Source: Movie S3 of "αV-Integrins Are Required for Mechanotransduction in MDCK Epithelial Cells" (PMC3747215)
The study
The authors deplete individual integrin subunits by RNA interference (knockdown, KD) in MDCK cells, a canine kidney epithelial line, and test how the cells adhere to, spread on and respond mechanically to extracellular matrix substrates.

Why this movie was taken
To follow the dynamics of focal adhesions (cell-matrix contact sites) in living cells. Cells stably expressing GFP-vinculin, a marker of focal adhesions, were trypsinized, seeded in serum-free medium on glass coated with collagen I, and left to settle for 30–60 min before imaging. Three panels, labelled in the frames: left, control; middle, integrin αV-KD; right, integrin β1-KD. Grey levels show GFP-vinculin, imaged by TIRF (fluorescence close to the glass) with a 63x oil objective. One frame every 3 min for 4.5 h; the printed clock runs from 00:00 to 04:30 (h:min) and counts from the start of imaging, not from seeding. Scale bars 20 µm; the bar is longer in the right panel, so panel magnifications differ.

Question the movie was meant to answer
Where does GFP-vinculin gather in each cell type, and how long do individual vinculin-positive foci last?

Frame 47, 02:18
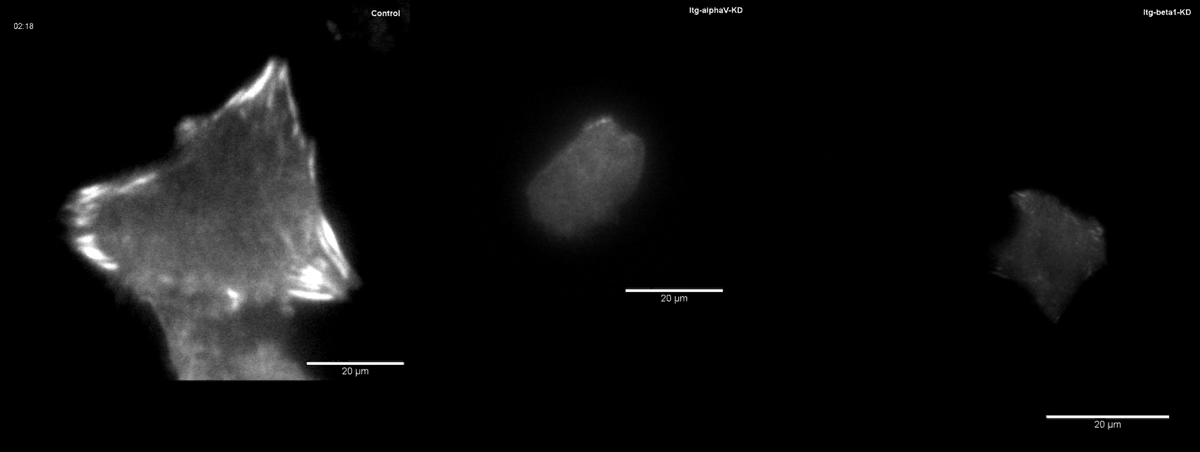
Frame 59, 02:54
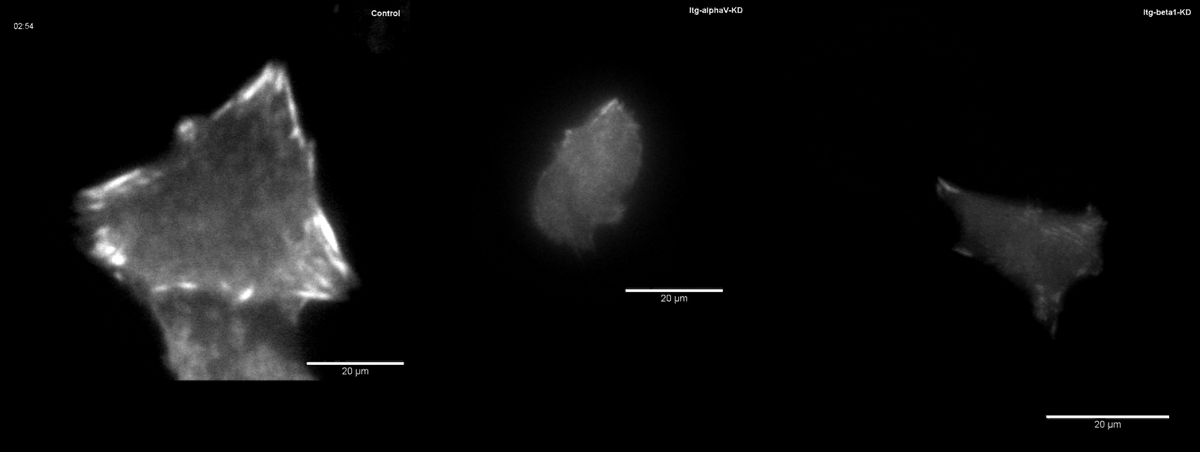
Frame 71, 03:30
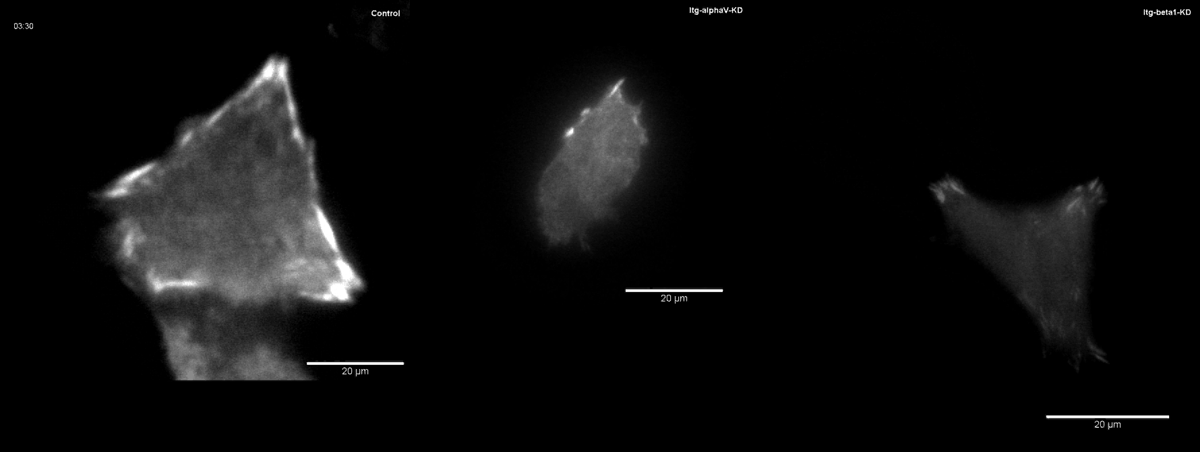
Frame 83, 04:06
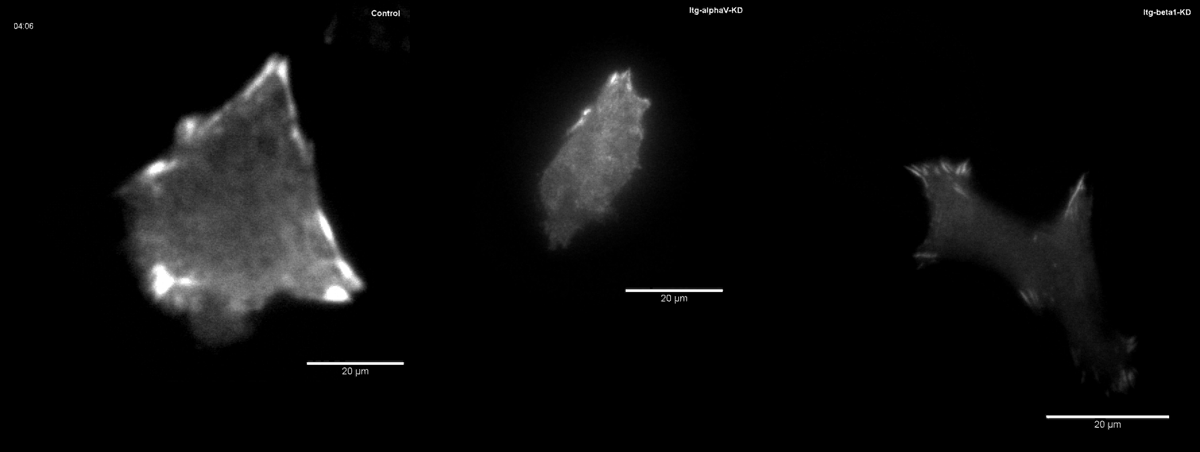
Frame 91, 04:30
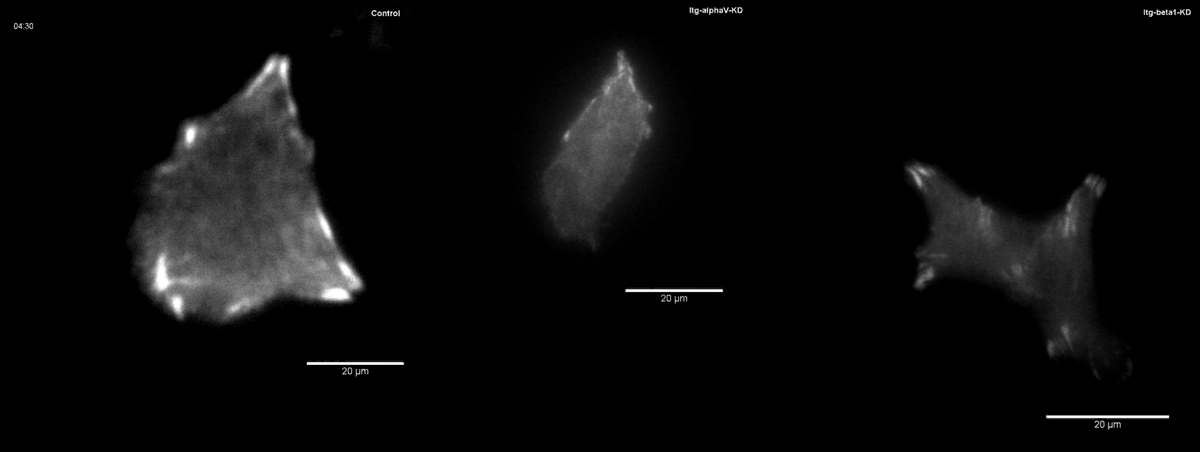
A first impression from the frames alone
The β1-KD cell repeatedly re-anchors on spots it had already lost. Seen: the cell's left end stands at about the same substrate position at 02:03 where a detached vinculin-positive remnant lies at 02:09. After the edge has withdrawn well inside it (02:18), a protrusion regrows and by 02:33 its vinculin-rich tip is back within about 1-2 µm of that spot (by eye). A prong with foci returns to nearly the same place at 02:42 and 03:12-03:27. The upper-left tip does the same: held at 02:48-02:54, gone at 02:57, back near the same place by 03:03. The notes mention refilling of the same ground once, but not the link to the remnant or the repeated use. Inference: lost contacts may leave integrin, membrane, secreted fibronectin or rearranged collagen that favours the next contact, so short-lived foci could act as a substrate memory. A retraction fibre too dim to see could also guide the edge back. The cell may simply have few directions to extend in, so chance must be excluded.

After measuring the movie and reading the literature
Cell edge returns, but no site memory shown
In one kidney cell depleted of β1 integrin, the edge pulls back and regrows to within about 1–2 µm of places it had left, but its new contacts are no closer to old contact spots than chance allows on ground it had covered before, so memory of lost contacts is not shown.

Integrin β1-depleted MDCK cells hold collagen poorly, and the paper reports that their vinculin foci are short-lived (Fig. 3A). The first reader noticed one such cell putting new contacts back where old ones had been lost, and proposed a memory in the substrate. No integrin, membrane or matrix was imaged, stage drift could not be measured, and only one cell is scored, so the cause stays untested.

The returns are real. As the left end withdrew, a small vinculin-positive remnant stood apart from the cell in frames 44–45. The edge drew back about 9 µm, regrew, and on three of three later visits came within 0.5–1.3, 0.8–1.5 and 1.8–2.0 µm of the remnant. The upper-left tip was lost at frame 60 and was back within 0.8 µm at frame 62. A bottom prong does the same.

The link to the remnant is weaker. This ground had held a focus before the remnant formed. The remnant brightened about sixfold after separating and was gone one frame later, which suggests a tether too dim to see. The background is clipped to zero, so neither tether nor residue is excluded.

Do contacts prefer old contact spots beyond preferring covered ground? On the late left side 26 of 27 focus births fall on covered ground. Within it, six birth episodes average the 44th percentile of distance to old foci (P=0.32). Ex-focus pixels gain foci somewhat more often (odds ratio 1.73), but so they do for several shifted maps; the same measure finds persisting and planted foci easily. Over 13 prong episodes, closeness to abandoned corners is not significant (P=0.09; within covered ground P=0.63).

Some results lean the other way. The six left prong episodes alone give P=0.025 along the reachable edge, though the region was chosen after seeing it, and P=0.18 within covered ground. The left bias is weaker with time reversed. Ground left 30 minutes or more earlier is still re-entered faster than unvisited ground, but this is also so in the reversed movie, which points to a fluctuating outline. The αV-depleted cell agrees only beyond 2 µm and shows the opposite at the edge itself.

A matrix footprint is therefore a credible rival: MDCK cells deposit fibronectin and laminin and prefer visited ground (PMC8257581), and the authors suspect endogenous matrix in these cells. Movie S2 gives one loose return and one remnant not revisited. Figures 3–5 and the passages read do not report site reuse.

I conclude: a genuine return in one cell, with no demonstrated memory of single contacts; at most another case of MDCK cells re-covering visited ground.

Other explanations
1. Footprint-level memory: secreted fibronectin or laminin makes all visited ground preferred. About 25%. For: shown in MDCK cells on fibronectin tracks (PMC8257581); the authors suspect endogenous matrix in β1-KD cells; the re-entry advantage lasts ≥30 min in this cell and the αV-KD cell does not show it at 0–1 µm. Against: the advantage is also there with time reversed; 20 focus births elsewhere include 7 on unvisited ground, and the lower prong advances several µm onto unvisited ground. Matrix was not imaged.

2. Contact-site memory: a lost focus favours the next contact at that spot. About 6%. For: single returns of 0.2–0.8 µm; left tip P=0.025, post hoc; pixel odds ratios above 1. Against: within covered ground neither births nor tips are significant, the odds ratio is not unique to zero shift, and contact there predates the remnant.

3. Fixed adhesive patch or collagen irregularity. About 4%. Not testable: no substrate label.

4. Drift or repeated frames creating or blurring the coincidence. Under 2%; no near-identical pair printed, drift not measured.

Separate question, the nature of the remnant: a tether or retraction fibre still joined to the cell, about 60%. For: it brightens after separating and is gone one frame later. Against: no fibre is visible at gain 15, though the background is clipped.

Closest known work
Nearest: PMC8257581 (d'Alessandro 2021, passages opened). MDCK cells leave long-lived footprints with fibronectin and laminin, favour visited areas and reverse at the edge of visited ground. Same: cell line and return to visited ground. Differs: whole-cell trajectories, mostly on fibronectin tracks over many hours, unmodified integrins. Left as new: only a description of prong tips returning within 0.2–2 µm in one β1-depleted cell on collagen, without proof of memory.

PMC4167701 (Hu 2014, passages opened). In fibroblasts the lamellipodium cycles around β3-integrin filopodia shaft adhesions and pauses at their distal edges. Differs: those adhesions are still present, not lost.

PMC7617726 (abstract only): review of migrasomes formed along retraction fibres; similar to the remnant in appearance only.

PMC3747215 (source): short focus lifetimes, suspected endogenous matrix; no site reuse.

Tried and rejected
Focus births against the equally reachable edge looked positive (late left 0.33); grouped into 6 episodes P=0.06, and within covered ground P=0.32.
Reversed-time births: left 5 episodes 0.44 and 0.51, other 5 episodes 0.32 and 0.47, so no clear asymmetry, with few events.
Ex-focus odds ratio 1.39–1.98, not unique to zero shift.
Prong tips: first version left 0.19 over 16 events; by episode and abandoned corners only, left 0.27 and 0.39, other 0.50 and 0.65. Reversed: left 0.50 and 0.69, other 0.15 and 0.34. The all-region means agree between directions (0.39 and 0.40), but the two regions do not.
Re-entry by age: my earlier reading that the advantage fades by 30 min held only at 1–4 µm with the early cell territory counted as old ground. With late history only it persists.
S2 tip tracking is unreliable. One script printed nothing and was replaced by a check.

